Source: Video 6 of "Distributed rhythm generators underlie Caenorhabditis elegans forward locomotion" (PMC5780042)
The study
The authors use optogenetics, neuron ablation and nerve cord lesions to ask where in the worm's motor circuit the rhythm of forward bending is generated.

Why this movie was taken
It compares adult worms whose ventral and dorsal nerve cords were cut behind the pharynx with an infrared laser (nerve ring may also be heat-damaged; not certain here). Strain: Punc-17β::miniSOG; Pacr-2::mCherry; Pmyo-3::NpHR::ECFP, not given retinal (ATR). Three parts play in turn after text cards. Part 1 is a mock control with no neurons ablated. Parts 2 and 3 are probably DB motor neurons killed by miniSOG (DA are also lost), then DB plus most VB killed (VB by infrared laser); this order is inferred. Worms swim in 17% dextran under dark field, appearing bright on black; vibration (about 200 Hz) is applied to induce locomotion. The green triangle marks the head, the green line the tracked centreline. Red clock in seconds; no scale bar.

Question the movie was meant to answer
How does the body move during vibration in cord-cut worms with and without B motor neurons?

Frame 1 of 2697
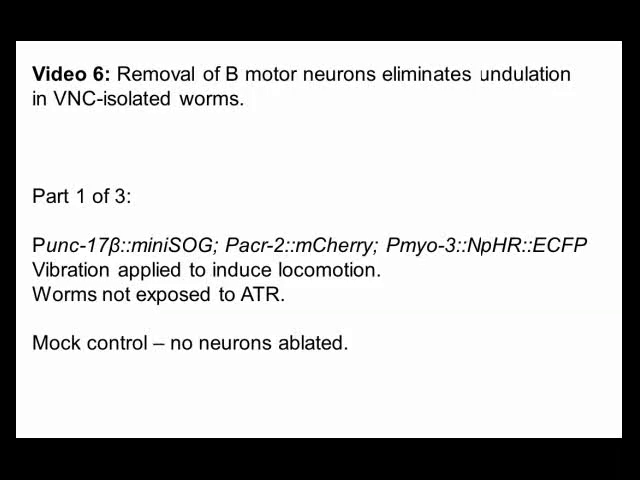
The system is the forward-locomotion circuit of adult *C. elegans*, in which cholinergic B motor neurons excite body-wall muscle: DB cells drive dorsal muscle and VB cells ventral muscle. From other work, they also recruit GABAergic D neurons that relax the opposite side, so bends alternate and travel from head to tail. AVB interneurons normally promote forward drive through gap junctions onto B cells, and B cells also sense bending of the body ahead of them, which helps pass the wave backward.

Here both nerve cords are cut behind the pharynx, so the body's motor neurons largely lose descending input from the head. If the body still undulates when vibration arouses the worm, rhythm can arise behind the cut. Killing B neurons then tests whether they are needed for it. MiniSOG makes toxic reactive oxygen under blue light, and mCherry from the *acr-2* promoter marks cholinergic motor neurons. NpHR in muscle should be essentially inactive without retinal, so light should not silence the muscle.

No worm is visible yet. The card introduces the mock control, with no motor neurons ablated, which sets the baseline for the cord-cut body. The card's title states the authors' conclusion, which the recordings have yet to show.

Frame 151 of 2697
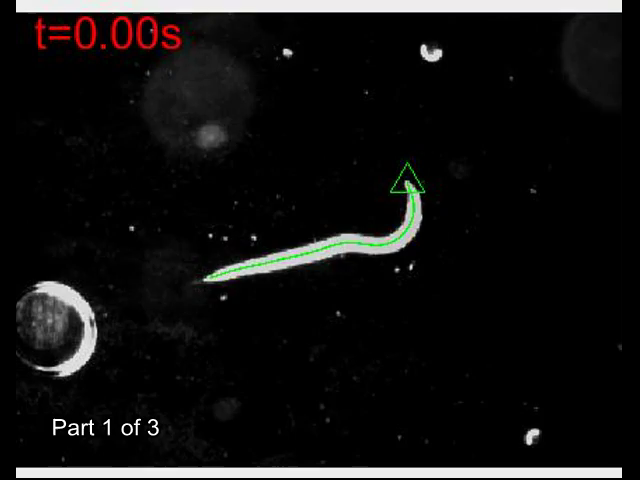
The cord-cut control worm starts the recording with its body muscle unevenly contracted along its length. A deep bend lies in the front third, a shallow bend to the opposite side follows near midbody, and the rear half is almost straight. Opposite bends in succession mean that muscle shortens on one side in front and on the other side farther back, which would fit a wave fading toward the tail.

The deep bend is centred about a fifth of the body length from the head, close to where the cut should lie, so neurons on either side of it could contribute. The midbody bend is well behind the cut and, if active, probably reflects B neurons there exciting local muscle. Dorsal and ventral sides cannot be told apart in this view.

A single posture does not show rhythm: sustained contraction, or passive bending after an earlier movement, could also produce it. The test is whether these bends alternate and travel tailward.

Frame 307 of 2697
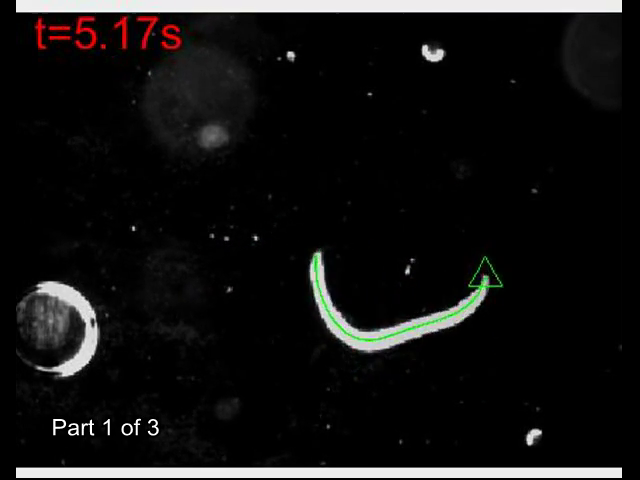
The body behind the cut answers arousal with fast, rhythmic contraction, first to one side and then with alternation. The worm is almost still until about 0.7 s; then the front bend deepens into a loop by 1.0 s, the midbody counterbend disappears, and the whole worm is coiled the same way by 1.5 s. Such an abrupt start suggests that vibration began just before it, although its onset is not marked. Passive pulling by the head is unlikely to curl the rear so tightly, so motor neurons behind the cut are probably driving local muscle.

The coil then opens and closes about every 0.6 s, being most open near 1.8, 2.5 and 3.1 s, with little bending to the other side. Drive is therefore already pulsing while it is lopsided, possibly because the cuts disturbed dorsal–ventral balance. The head marker is unreliable while the body overlaps.

From about 3.5 s true alternation appears. An opposite bend follows the favoured one backward, crossing midbody at 3.67 s and again at 4.67 s, while favoured bends pass midbody at 4.17 and 5.0 s. A cycle near 0.8–1.0 s with front bends leading fits a tailward wave, as expected if B cells respond to bending ahead of them.

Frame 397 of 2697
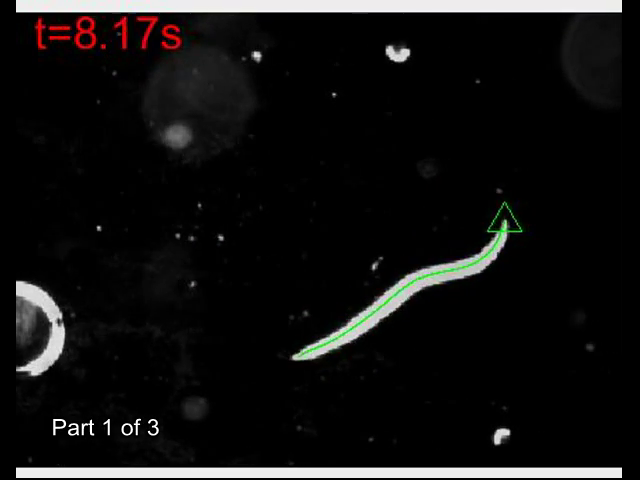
The body muscle behind the cut keeps bending rhythmically, so motor neurons there can probably alternate muscle drive with little input from the head. Between 5.17 and 6.67 s the rear half switches sides about every half second, suggesting a cycle near 1 s, although bends to the original side remain deeper.

The bends travel tailward: a deep bend in the front third at 6.67 s lies near midbody at 7.17 s and farther back, but shallower, at 7.67 s. An opposite bend then forms ahead of it and reaches midbody by 8.17 s. Relative to nearby particles the worm advances head first, which supports backward-travelling waves producing thrust.

B neurons, still intact, probably excite each side in turn while D neurons relax the other. The head bends too, so mechanical or proprioceptive coupling across the cut could help pace the rear. After about 7 s the wave slows and flattens, and by 8.17 s the rear is almost straight, perhaps because drive dips for a cycle.

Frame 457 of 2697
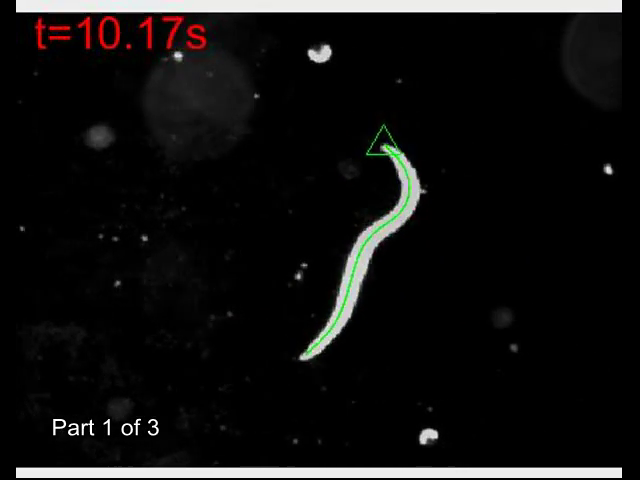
Motor neurons behind the cut are still driving alternating bends, so the weakening by 8.17 s was only temporary. At 8.50 s a deep bend sits in the front third with an opposite one in the rear. By 8.83 s the deep bend has reached the rear, with an opposite bend near midbody and a fresh one forming near the head. A similar pattern returns at 9.17 s, so this cycle takes about 0.7 s.

The next cycle is slower and more one-sided but still a tailward wave: at 9.50 s the whole body curves to the favoured side, by 9.83 s that bend occupies the rear while the front straightens, and at 10.00 s an opposite bend is forming in the front half. The corresponding opposite front bend came at 8.83 s, making this cycle about 1.2 s. By 10.17 s three alternating bends are back. Cycle length therefore varies nearly twofold, as might happen if each bend must reach a stretch threshold before the next begins. Stronger drive to one side probably turns the worm as it advances modestly past nearby particles.

Front bends precede those behind, which fits B-cell proprioception passing the wave backward. Because the head keeps moving, its mechanical influence on the rear's timing cannot be excluded.

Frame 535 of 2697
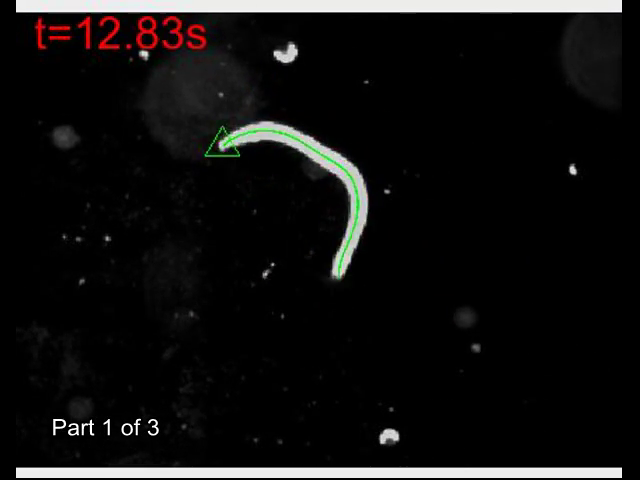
Motor neurons behind the cut keep the body bending rhythmically, and the wave is now easier to follow. The bend to the favoured side starts in the front third at 10.17 s, involves nearly the whole body at 10.67 s, and sits in the rear half at 11.00 s as the front unbends. A new deep front bend and a rear counterbend follow at 11.50 s. By 12.00 s the rear has switched back, and the pattern roughly repeats through 12.83 s. The rear cycle is therefore about 1.0–1.3 s, longer than the 0.7 s cycle seen near 9 s.

Counterbends stay shallow, and by 12.83 s only a nearly straight stretch separates two bends to the favoured side. Excitation of the opposite muscle is probably weaker, or D-neuron relaxation of the favoured side incomplete. The worm advances roughly a third of a body length past nearby particles while turning toward the favoured side, so the bends do generate thrust. Front bends still come first, so the sequence fits proprioceptive relay but does not exclude local oscillators paced by the head.

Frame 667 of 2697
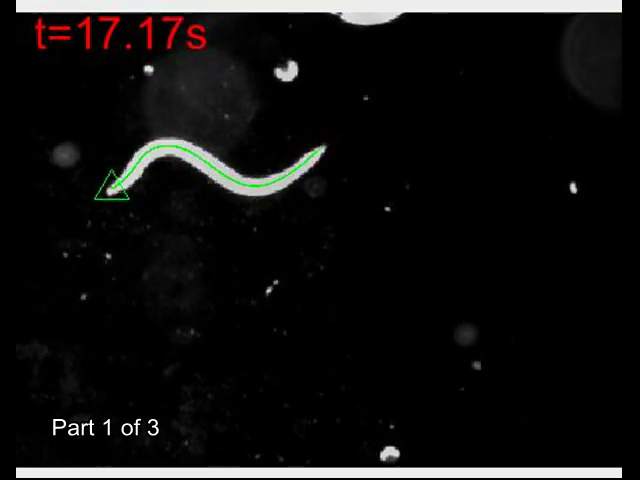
Motor neurons behind the cut alternate in every cycle and gradually drive both sides of the body more evenly. Favoured bends pass midbody at 13.5, 14.5, 15.3 and 16.7 s, with an opposite bend between each pair, so the cycle averages about 1 s but ranges from roughly 0.7 to 1.3 s. The moments when the worm seems to curve only one way, such as 13.50 s, are phases of this wave rather than a loss of alternation. The opposite bends deepen across the interval, and by 17.17 s the rear counterbend is almost as deep as the front bend. Weak excitation of the opposite muscle, or poor relaxation of the favoured side, therefore cannot be a fixed defect; the bias probably varies with arousal or with how well B and D neurons coordinate.

Bends still travel tailward, taking about 0.4–0.5 s to pass from the front third to the rear third. The worm advances head first by about 0.4 of a body length past nearby particles, on a straighter course, as more balanced thrust would produce. The head bends throughout, so its influence on timing remains possible.

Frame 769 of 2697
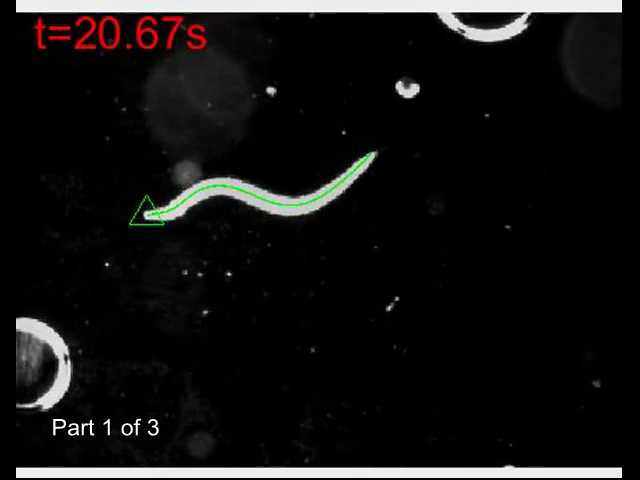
Motor neurons behind the cut have settled into a steadier rhythm driving both sides. The front and rear bends swap sides each half cycle, and nearly the same posture returns at 18.33, 19.50 and 20.67 s, so the cycle is about 1.2 s, within my earlier estimate. The bends flatten around 17.83–18.33 s and then partly deepen again without losing alternation, so the strength of muscle drive can vary without breaking the rhythm.

Opposite bends now sit about a third of a body length apart, and at 20.67 s the head adds a third bend. Each bend passes from the front third to the rear third in about 0.6 s, a slower wave than in the previous seconds, and the worm advances head first by about a third of a body length past nearby particles on a fairly straight course.

Head and rear keep the same pace, which fits proprioceptive or mechanical coupling across the cut, so this part alone still cannot show that the rear would oscillate independently.

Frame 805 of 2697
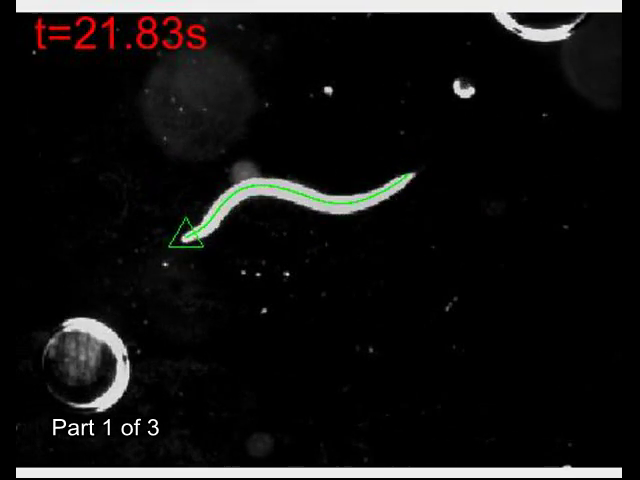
Motor neurons behind the cut continue passing bends backward along the body, and one wave can be followed from end to end. The bend in the front third at 20.67 s reaches midbody by 21.00 s and the rear quarter by 21.33 s. Meanwhile an opposite bend forms behind the head at about 21.17 s and follows the same path, lying about two thirds of the way back by 21.83 s. Both travel at roughly 0.6–0.7 body lengths per second, and the starting posture nearly returns after 1.0–1.2 s, supporting my earlier period.

Each bend flattens somewhat toward the tail but shows no obvious pause in the trunk, as expected if B cells excite muscle in sequence while D neurons relax the opposite side. The worm advances about a tenth of a body length past nearby particles, far slower than the wave, probably because the body slips in the fluid. New bends still appear first near the head, so its pacing influence remains possible.

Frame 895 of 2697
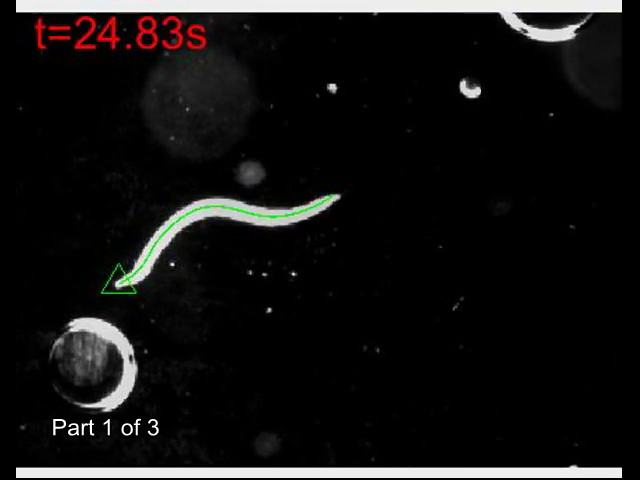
Motor neurons behind the cut hold a regular alternating rhythm for three full cycles. The body returns to nearly the same posture at 21.83, 22.83, 23.83 and 24.83 s, with front and rear bends reversed at each half second between, so the period is about 1.0 s, at the fast end of my earlier estimate. The bends return at slightly different points along the body, suggesting small cycle-to-cycle timing variation.

Opposite bends stay about a third of a body length apart and are of similar depth on the two sides, so B-neuron excitation and D-neuron relaxation are probably well balanced. The worm advances about a third of a body length past nearby particles, roughly a ninth per cycle, which fits continued tailward waves with considerable slip.

Head and trunk remain locked in rhythm despite the cord cuts. Proprioceptive coupling could explain this, but a trunk oscillator entraining with the head would look the same.

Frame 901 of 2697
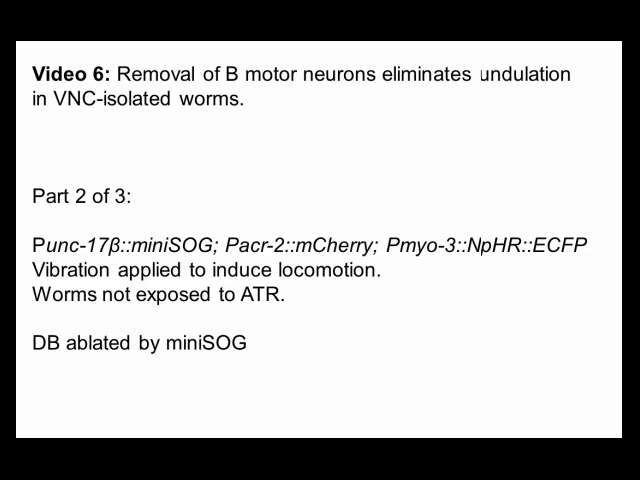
The experiment now moves to a worm whose motor circuit lacks its DB motor neurons; the card confirms miniSOG ablation, settling the inferred order for this part. No worm is visible yet, so nothing can be said about its movement.

Known wiring suggests what to look for. DB cells excite dorsal muscle and also VD neurons, which relax ventral muscle, so losing them should weaken both halves of a dorsal bend. Surviving VB cells can still excite ventral muscle and, through DD neurons, relax dorsal muscle. Dorsal drive could persist through AS neurons, and passive elasticity could straighten ventral bends. DA loss should matter less for forward movement, since A neurons mainly drive reversal, but it is a confound.

The control's roughly 1 s alternating, tailward wave is the baseline. Bending biased to one side would fit missing dorsal drive; rhythm behind the cut would suggest that DB cells are not strictly required.

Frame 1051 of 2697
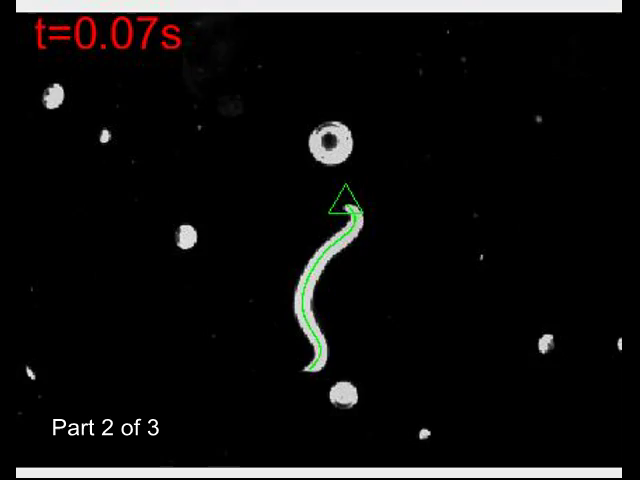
The DB-ablated worm begins with both sides of its body wall bent, so losing these dorsal exciters has not left the trunk curved to one side only. The head bends sharply, a broad opposite bend lies just behind midbody, and the tail region bends back to the head's side. The last two lie well behind the expected cut, and because they face opposite ways, one should be dorsal and the other ventral, although this view cannot say which.

The ventral bend could be driven by surviving VB cells. The dorsal one might reflect AS neurons, surviving DB cells, or dorsal muscle tone where VB drive is low. Either bend could also be left over from earlier movement or shaped passively by neighbouring regions.

This opening posture therefore weakens the simplest expectation of one-sided bending, but says nothing yet about rhythm. The test is whether the two rear bends swap sides and travel tailward as in the control.

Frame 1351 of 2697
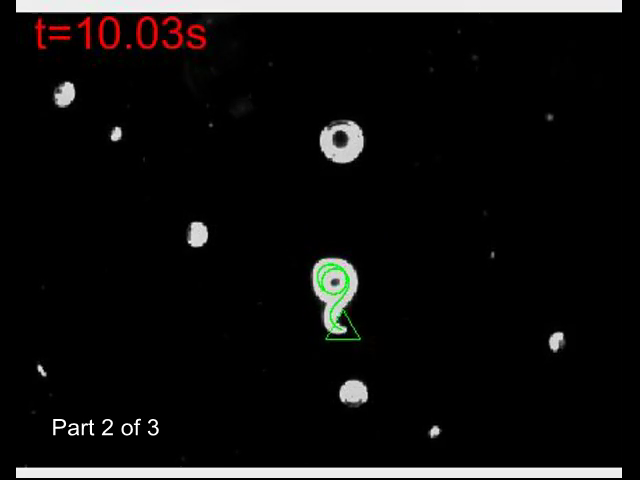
The trunk muscle behind the cut snaps into a sustained one-sided contraction. The worm barely changes posture for the first 0.9 s; then the broad midbody bend closes abruptly into a loop by 1.4 s, and by 1.70 s the tail's opposite bend is gone. The control burst into its coil at almost the same clock time, so vibration probably began just before, although it is unmarked. Over the next 8 s the coil tightens slowly, as the thin tail tip swings round, with one small step near 3.9 s, and is wrapped in by about 8.7 s. The head keeps a bend the opposite way, so the part in front of the cut does not share the trunk's bias. My earlier reading that the opening posture weakened the expectation of one-sided bending now looks wrong.

This fits ventral drive from VB cells going unopposed, with DD neurons relaxing dorsal muscle, although ventral cannot be identified here. The control also coiled by about 1.5 s, but it opened and reclosed its coil about every 0.6 s and was alternating by 3.5 s, so what distinguishes this worm is that its coil never reopens; one worm cannot settle the cause. There is no rhythm or net progress. The strong, fast onset argues that the worm was aroused, so the missing element is more likely release or opposition than excitation.

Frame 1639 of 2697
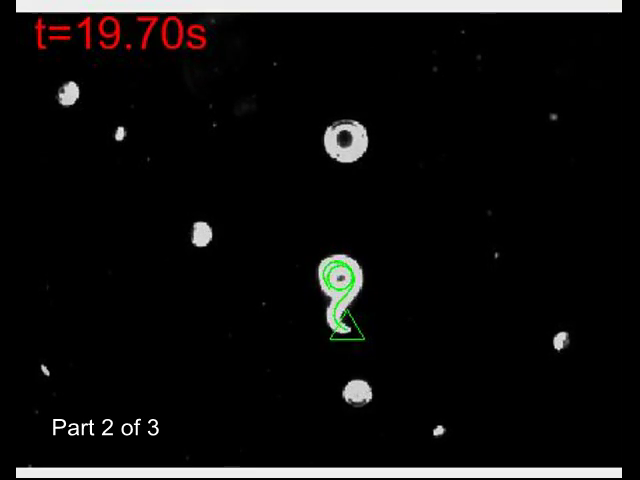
The trunk muscle of the DB-ablated worm holds its one-sided contraction for almost ten more seconds, with the coil unbroken and its central gap closing only slightly. Followed about six times a second, successive postures are nearly identical, so neither a full-body rhythm like the control's, at about 1 s per cycle, nor a visible twitch occurs. The worm makes no headway relative to nearby particles.

Such a steady posture fits tonic VB excitation with little dorsal opposition, and possibly sustained stretch feedback, but muscle tone or overlapping turns holding each other could also maintain it.

The head is almost still too, apart from a slight loosening of its opposite bend. Loss of trunk DB cells does not readily explain that, so fading arousal or heat damage to the nerve ring may contribute. Whether vibration continued through this stretch is not marked, so the absence of rhythm cannot yet be blamed on DB loss alone.

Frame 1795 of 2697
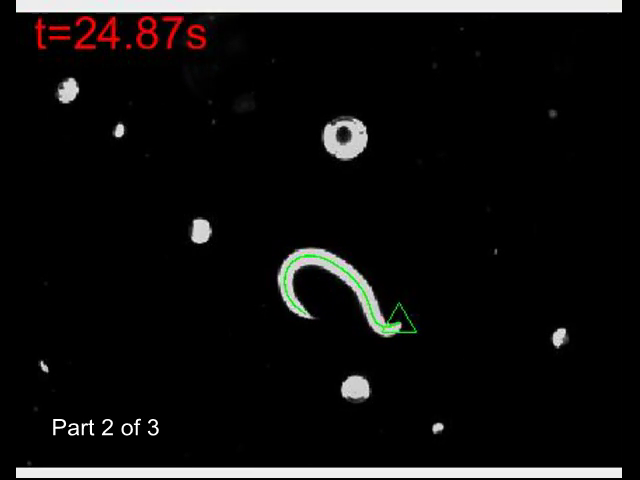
The DB-ablated worm's trunk releases its coil after staying clenched until at least 20.53 s. The tail tip slips outside the coil by 21.37 s, the anterior trunk straightens, and the single loop left at 23.03 s opens into a hook by 24.87 s. My earlier "locked" contraction is therefore reversible.

Straightening runs from front to rear, leaving the deepest bend in the posterior half, but the trunk keeps its original side throughout. Muscle on that side is therefore shortening less, with no counterbend behind the neck to show active alternation. Waning VB excitation plus body elasticity could explain this; weak dorsal drive from AS neurons could contribute.

The release takes about 4 s, several control cycles, and the head keeps its opposite bend. The head shifts as the body unfolds, but the worm makes no clear headway past nearby particles. Vibration may have triggered the release, but its timing is unmarked. One slow unwinding is not rhythm, though the tailward order resembles the control's uncoiling.

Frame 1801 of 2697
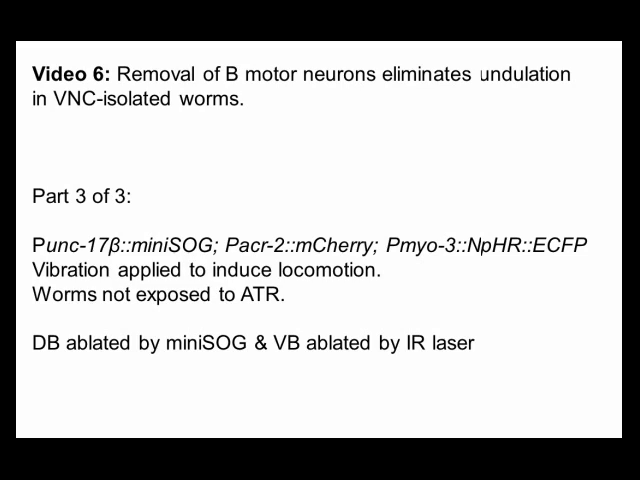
The experiment now turns to a worm that has lost B-neuron drive on both sides: the card confirms miniSOG killing of DB and infrared-laser killing of VB, settling the last inferred order. No worm is visible yet. The DB-ablated worm's recording ended with its trunk still bent to the original side and no rhythm sampled.

Known wiring suggests AS neurons could still excite dorsal muscle and any surviving VA or VB cells ventral muscle, while D neurons lose much of their excitatory input. If VB cells held the previous worm's coil, this trunk should probably be straighter and slacker; a tight coil would instead favour muscle tone or other neurons. Head muscles have their own motor neurons, so head bending could persist and tug the trunk passively, but such bends should fade toward the tail. Laser heat could also harm neighbouring D, AS or VA cells, so paralysis alone would not implicate only B neurons.

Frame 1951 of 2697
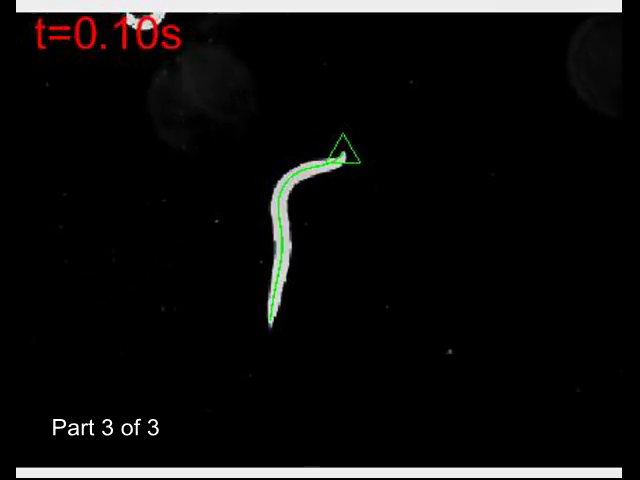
The worm lacking DB and most VB drive starts with its trunk mostly relaxed rather than coiled. The only strong body bend lies about a third of the way back from the head, a shallow opposite bend follows just behind midbody, and the rear third is nearly straight. The nose turns opposite to the front bend, which head motor neurons ahead of the cut could produce.

The front bend probably lies behind the cut, so it may reflect residual excitation from surviving VB, AS or VA cells, resting muscle tone, or a posture left from earlier movement. The straighter rear fits my expectation that losing VB cells would slacken the trunk, but only weakly: the intact control opened in a similar shape, and the DB-ablated worm also began uncoiled before tightening within 2 s. The test is whether these bends change sides and travel tailward, or stay fixed while only the head moves.

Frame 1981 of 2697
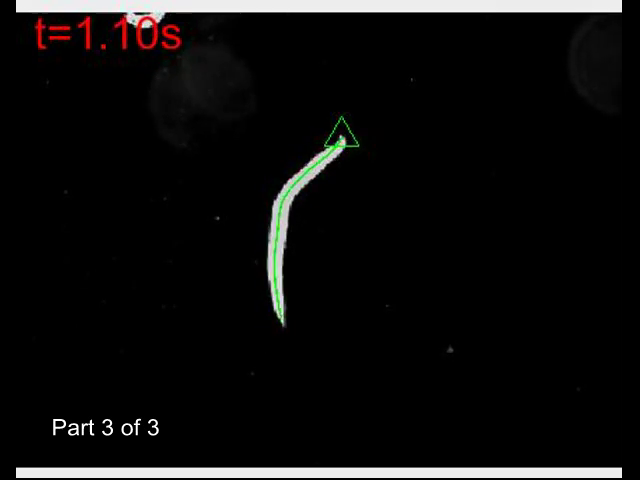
Weak muscle drive probably survives in the trunk despite the loss of most B neurons. The front bend relaxes first, losing about a third of its depth by 0.93 s, and its peak shifts slightly rearward, to nearly 40% of the way back. The shallow midbody counterbend then fades, and between 0.77 and 1.10 s the rear curves gently to the same side as the front bend. Elastic recoil alone should stop at straight, so the rear's crossing to the other side hints at active shortening there, perhaps through surviving VB, VA or AS cells. Fluid drag as the body unbends could also contribute.

The front-to-rear order resembles a weak tailward wave, but no new opposite bend forms behind the neck, and a control cycle lasts only about this long. The nose shifts slightly as the front straightens, while the tail makes no clear forward progress. The two earlier worms burst into movement at about 0.8–1.0 s, so if vibration started at the same clock time here, this worm answers it with only a slow, gentle curve. One rear reversal is not yet rhythm.

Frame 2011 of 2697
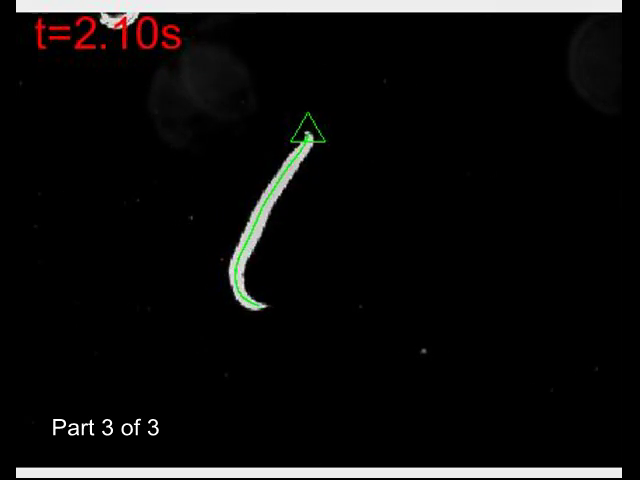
The rear trunk muscle now contracts strongly on one side, so effective drive survives despite the loss of most B neurons. The rear's gentle curve changes little until about 1.4 s, then tightens into a hook over the last quarter or so of the body by 2.10 s, while the front bend flattens almost completely. Drag from the unbending front could swing the tail, but is unlikely to curl it this tightly, so my expectation of a slack trunk does not hold for the rear.

Surviving VB, VA or AS cells could drive this contraction. The handover resembles a tailward wave, yet the front bend mostly fades in place while a separate bend on the same side grows behind it. The sequence takes about 2 s, against under 1 s for a control wave.

No opposite bend forms behind the neck, and the worm makes no clear headway past nearby particles. This is still one slow contraction rather than rhythm.

